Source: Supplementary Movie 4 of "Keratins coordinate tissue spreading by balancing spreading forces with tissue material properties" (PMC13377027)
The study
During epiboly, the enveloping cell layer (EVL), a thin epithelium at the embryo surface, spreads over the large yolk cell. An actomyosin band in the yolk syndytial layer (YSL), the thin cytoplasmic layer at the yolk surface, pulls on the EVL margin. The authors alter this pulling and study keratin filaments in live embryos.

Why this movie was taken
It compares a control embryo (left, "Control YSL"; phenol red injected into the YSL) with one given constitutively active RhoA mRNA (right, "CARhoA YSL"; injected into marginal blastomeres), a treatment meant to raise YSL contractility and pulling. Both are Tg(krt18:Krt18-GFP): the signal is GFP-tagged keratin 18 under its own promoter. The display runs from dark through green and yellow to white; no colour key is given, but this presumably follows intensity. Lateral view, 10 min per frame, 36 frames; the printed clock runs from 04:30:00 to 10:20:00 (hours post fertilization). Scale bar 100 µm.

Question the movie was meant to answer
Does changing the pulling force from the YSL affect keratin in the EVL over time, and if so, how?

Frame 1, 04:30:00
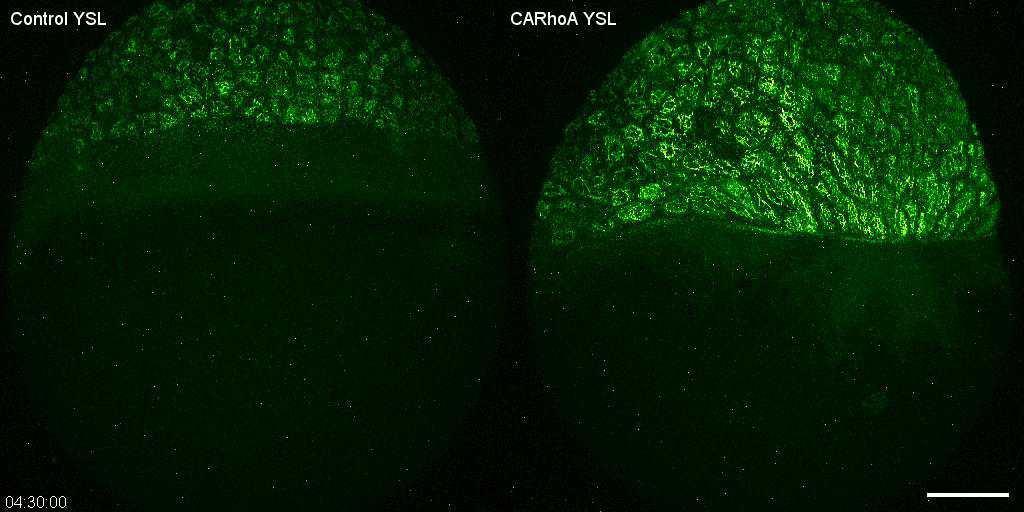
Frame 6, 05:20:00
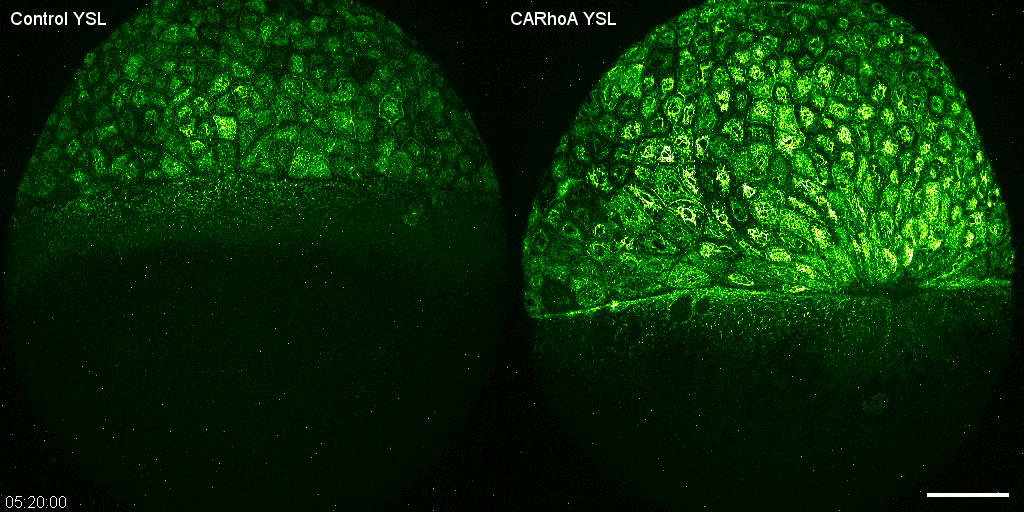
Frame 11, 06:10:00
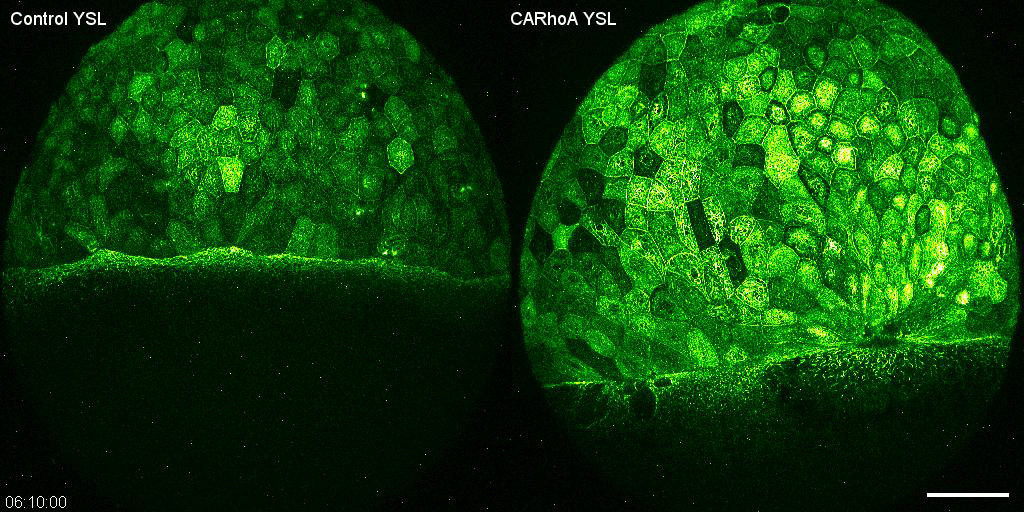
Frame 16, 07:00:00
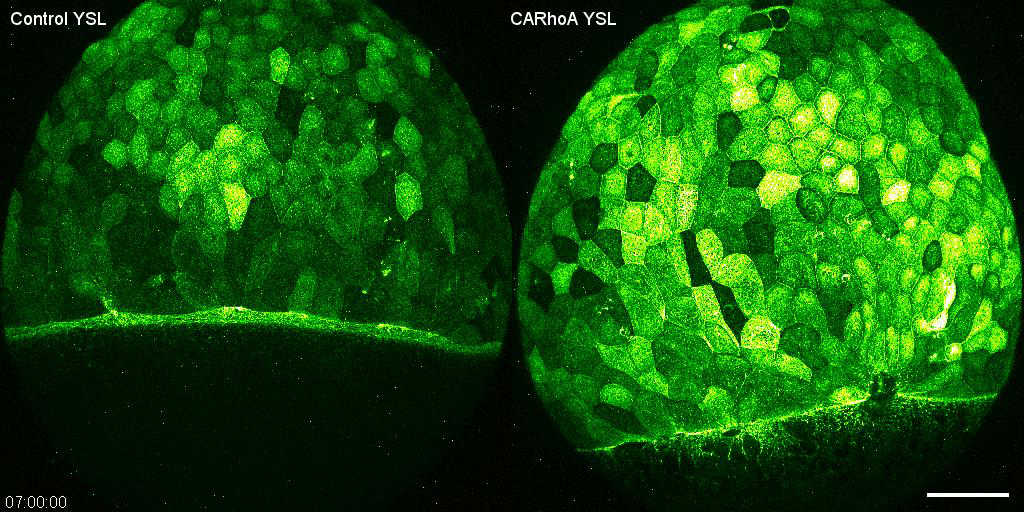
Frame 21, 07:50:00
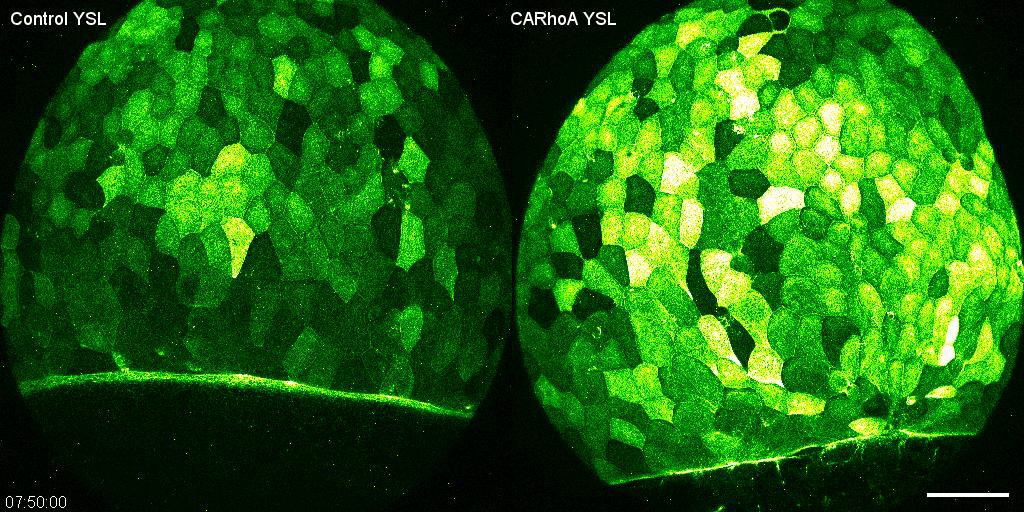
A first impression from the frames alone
YSL keratin matures from puncta to short filaments to animal-vegetal strands, then is lost as the margin arrives. Frames: puncta appear beyond the margin from about 05:00, thicken into short rods by 06:10, and form longer, root-like strands pointing vegetally by 06:50-07:40. They then vanish near the advancing margin. Established: the yolk cytoplasmic layer has microtubule arrays running along the animal-vegetal axis. Inference: YSL keratin may assemble on or be carried along these arrays, or be stretched by flow toward the margin, and so form a second load-bearing network in the yolk cell. The control shows mostly puncta in a narrowing belt, so strand formation may respond to contractility.

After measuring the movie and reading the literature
Yolk-surface keratin specks grow into short filaments
In a zebrafish embryo given active RhoA, keratin in the yolk's surface layer goes from specks to short filaments and a few longer strands before the cell sheet's edge arrives, but the filaments show no overall direction and it is not yet clear that RhoA caused the change.

What was not tested comes first: these movies carry no microtubule or nuclear label and no myosin block, so the cause of the filaments, and whether they are compacted or dissolved at the margin, is open. There is one embryo per arm in each of two movies.

What is seen: in the CARhoA embryo, keratin ahead of the epithelial margin changes from specks at about 05:00 to short rods at 05:50-06:10, with a few long strands at 06:40-07:40. Objects over 10 µm rise from 0 of 45 at frame 5 to 20 of 119 at frame 9; the longest is 39 µm. Deep yolk gives almost none. Progression in this embryo is real.

The contrast with the control is weaker than it looks. At frame 9 the control has 8 of 47 objects over 10 µm, the same fraction, and a higher median length. Elongated objects at frames 5-8 have equal medians. CARhoA has more objects, and they persist, whereas the control belt draws into a narrow band after frame 11. A stage or geometry difference could give this.

The stated direction is not supported overall: 49 of 98 elongated objects at frames 9-13 and 27 of 53 at frames 14-17 lie within 45 degrees of the animal-vegetal axis. A left-sector lean (17 of 26, frames 14-17) depends on threshold. By eye, strands there run between or loop around dark bodies about 20 px wide; that these shape the strands is inference. The microtubule idea has no direct support.

The best support for a CARhoA effect is Movie 5, one embryo. At 05:20 its YSL is filled with separate wavy filaments, apart from the EVL and roughly along the margin, while the control has specks (p90 skeleton length 8-18 v 3.4 µm). Median length in the denser region is only 2.4 µm, near control, so part of the difference is density and a long tail.

The source paper already reports YSL keratin, shows it becoming denser in controls (Fig. 7A) and measures its flow, which actin is said to compress. Its CARhoA figures show the EVL. What is left as new is modest: YSL keratin may itself assemble sooner under CARhoA, and its filaments are not generally animal-vegetal. I put the CARhoA effect at about even odds and tension as its cause lower.

The deciding test is YSL-only keratin measurement inside and outside H2A-mCherry-labelled regions, stage-matched, with local myosin inhibition and labelled microtubules.

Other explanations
1) Microtubule-guided strands. For: a yolk microtubule network is established (PMC12132318). Against: no overall AV bias; Movie 5 CARhoA filaments lie 7-21 degrees from horizontal, roughly along the margin, coherence 0.15-0.44. Not directly tested. ~0.12.
2) EVL protrusions or retraction fibres. Against: most objects are detached, tens of µm ahead; dark gap from EVL in Movie 5; source z-reslice puts keratin in the YSL of untreated embryos. ~0.05 for rods, ~0.2 for strands touching the margin.
3) Gain or brightness. For: CARhoA embryo is brighter. Against: control specks pass the same threshold (63 v 45 at frame 5); a looser threshold gives control maximum 21 µm v 29-40. A stricter threshold at frames 9-13 gives 16 v 19 µm, a weak contrast. ~0.25.
4) Stage or geometry: the control belt compacts early, hiding filaments; Fig. 7A control shows denser short filaments by 9.5 hpf. ~0.45, compatible with the best explanation.
5) Local CARhoA dose or injury at the scar (x about 890). For: densities by quarter 4.7/7.2/9.2/5.6 at frame 9 and 2.0/6.8/7.2/5.9 at frame 11. Against: the control is also uneven (4.8/3.3/1.5/0.2 at frame 9) and the quarter holding the scar is not the densest. ~0.15.

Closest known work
Nearest: PMC13377027 (source, opened): YSL keratin, its increase in controls and coupling to actin flow are the same; left as new is only the YSL keratin form under CARhoA and the absence of AV order. PMC7067805 (opened, passages): cultured keratinocytes nucleate keratin at the periphery, then filaments grow, flow inward and bundle; different system. PMC12132318 (opened, passages): yolk microtubule network and bundling; no yolk keratin filaments in the passages. PMC5909619 (abstract only, not opened): RhoA GEF Solo binds K8/K18. PMC12912265 (abstract only, not opened): Camsap2a and yolk actomyosin flow.

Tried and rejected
An automatic intensity-drop margin tracker failed on the CARhoA side; hand-placed polylines were used, with ridge refinement or interpolation. Structure-tensor order was -0.15 to -0.01 in CARhoA before frame 19, slightly margin-parallel if anything, then -0.21 and -0.15; control -0.30 to -0.74 at frames 11-23 is the band itself. Belt integrals rejected. Dark bodies not segmented, since they are outlined by the strands in question. Flow not attempted at 10 min per frame. An injury or dose gradient by sector was weakened because the control is uneven too.

